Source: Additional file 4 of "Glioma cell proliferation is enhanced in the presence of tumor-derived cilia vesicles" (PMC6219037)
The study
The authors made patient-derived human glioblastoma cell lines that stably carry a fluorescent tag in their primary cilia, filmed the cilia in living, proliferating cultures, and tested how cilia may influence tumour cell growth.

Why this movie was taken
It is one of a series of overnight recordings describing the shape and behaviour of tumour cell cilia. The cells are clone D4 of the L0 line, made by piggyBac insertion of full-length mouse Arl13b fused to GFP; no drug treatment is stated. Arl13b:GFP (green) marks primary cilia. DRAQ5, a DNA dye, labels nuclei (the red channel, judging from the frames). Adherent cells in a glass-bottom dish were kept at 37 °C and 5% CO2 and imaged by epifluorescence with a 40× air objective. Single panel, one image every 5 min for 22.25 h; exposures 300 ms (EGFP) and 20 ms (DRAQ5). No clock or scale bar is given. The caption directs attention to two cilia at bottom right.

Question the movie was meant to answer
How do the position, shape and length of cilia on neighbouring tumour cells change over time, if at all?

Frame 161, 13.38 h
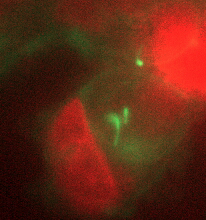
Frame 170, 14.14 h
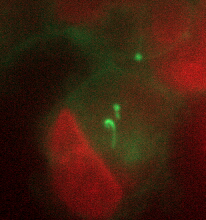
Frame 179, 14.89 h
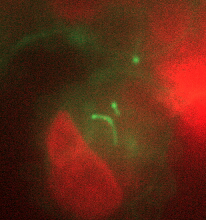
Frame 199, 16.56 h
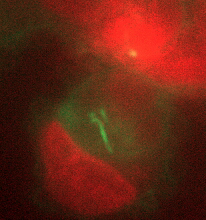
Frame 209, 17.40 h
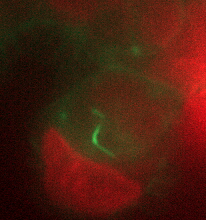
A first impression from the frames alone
A primary cilium appears to shed its Arl13b-rich bulb. Seen: the bulb stands off on a thin neck at 15.22 h. At 15.31 h a compact spot lies beyond a remaining stub, then drifts and fades. By 16.56 h the neighbour is a short, even, dim rod with about half its 14.9 h signal, while the long cilium is little changed. Inference: scission of a swollen ciliary end, since the loss lasts to the end of the movie and affects one of two cilia in the same view. Known from other work: swollen ciliary tips can be released by actin-dependent fission (PMC8789910), and Arl13b:GFP in L0 cells has been linked with tip excision (PMC10571910). The precursor lasted many hours, since a bulb-and-tail form recurs from early in the movie. This is a candidate, not proof: a steep end leaving focus could mimic separation, and overexpressed Arl13b may promote it.

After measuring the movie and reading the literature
Tumour-cell cilium sheds its tip, which lingers nearby
In one event, the short cilium of a glioblastoma cell loses its bright, swollen end as a separate spot and keeps about half its tagged protein; a spot then stays within a few micrometres for over two hours, and the paper's own caption already says that a cilium in this movie appears to detach its tip.

First, what could not be tested: there are no z-stacks, membrane or axoneme marker, so scission itself, which end is distal, and any mechanism remain inferred. The mass-balance test, which could be run, is only partly passed.

A primary cilium can lose its end as a vesicle. In this movie one of two paired glioblastoma cilia appears to do so, once. At about 15.2 h its Arl13b:GFP-rich bulb stands on a neck; by 15.31 h it is a separate spot. The stub ends with 47% of its 14.9 h signal and regains no bulb up to 22.25 h. A second segmentation finds the same halving. The long cilium dips modestly but is not halved.

Spot plus stub matches the total just before separation within 15% in 4 of 12 measurable frames. At 15.3-15.7 h about 25-45% is missing, when the spot is blurred, and the second segmentation disagrees in single frames. When spot and stub overlap at 16.31 h, the joint object reads 4,505-4,615, near the earlier 4,648. I read this as shedding, about 85% likely, with a spot moving in and out of focus.

The first account needs one correction. The spot does not just drift and fade: it nears the stub again, overlaps it, appears beside the long cilium's end, stands alone at 16.73 h and wanders until 17.57 h. There is no link above background at 15.3-15.5 h or after 16.7 h, but there is signal between spot and stub at 15.7-15.9 h, so a tether or renewed contact is open. That it is one particle is inferred; the long cilium shows no drop when the spot appears beside it. Its slow steps suggest that it is held near the cells.

Release is seen in 4 of 5 other movies opened; the fifth, chosen by the authors for another behaviour, showed none in the sampled frames. Lingering is seen in 2 of those 4. These were selected films, so they give no rate.

The paper already has the result: its caption for this movie says that one cilium appears to detach its tip. Figs 3, 4 and 5 and Additional file 15 show the phenomenon in other cells. PMC8789910 shows induced fission with the same outcome. What is left is small: a halving with partial balance, and a two-hour stay with re-approach, in one event. Fast z-stacks with a membrane marker would decide the tether; two-colour neighbours would decide contact with the second cilium.

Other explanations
1. Steep bulb leaving focus, still attached: about 5%. For: dim, blurred spot and missing signal at 184-189. Against: separate sharp spot at 193-195 and 201, no lasting return of the stub's signal.
2. Thin tether so that scission is complete only later, perhaps by 16.6-16.7 h: about 30%; this overlaps with the main explanation and changes only its timing. For: bridge signal at 189-191, overlap at 196, faint arc at 197. Against: no link above background at 184-186 and 201-211.
3. The spot at 199-211 is a second particle, from the long cilium: about 15-20%; also compatible with the first shedding. For: it appears beside that tip; identity cannot be followed through 196-198. Against: the long cilium does not fall when it appears (10,168-11,230 at 197-198; 11,157-12,580 at 199-202).
4. Unrelated vesicle passing: about 5%. Against: timing and the lasting loss from the stub.
5. Bleaching or exposure flicker: about 2%. Against: the other cilium is not halved.

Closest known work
Nearest: PMC6219037 (opened), same movie and, on my match, same event in its caption. Left as new: only the signal halving with partial balance, and the two-hour stay with re-approach, in 1 event.
PMC8789910 (opened): PIP2-induced fission in NIH3T3, swelling then vesicle leaving the tip, cilia about 44.5% shorter; induced, other cell type.
PMC10571910 (opened): raised ARL13B in glioma, SMO at tips, apparent budding; refers back to L0 tip excision.
PMC6699714 (opened): live whole-cilium shedding, some distal detachment; most of the cilium goes at once.
PMC3541541 (opened): cilia-cilia contacts lasting hours in MDCK; no vesicle handover in the passages read.
PMC9438925 (search hit only): review of ciliary vesicles.

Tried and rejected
Focus loss alone, bleaching, saturation and duplicate frames. A visible tether at 184-186 or 201-211: none; at 189-191 a bridge cannot be excluded. Long cilium as source of the later spot: no drop seen. Signal handover to the long cilium: no clear step, but its segmentation varies by 10-20%. Spot sums from a check after frame 203 (up to 3,027) take in local cell background and were not used. Whole-movie totals were unreliable where cilia touch.

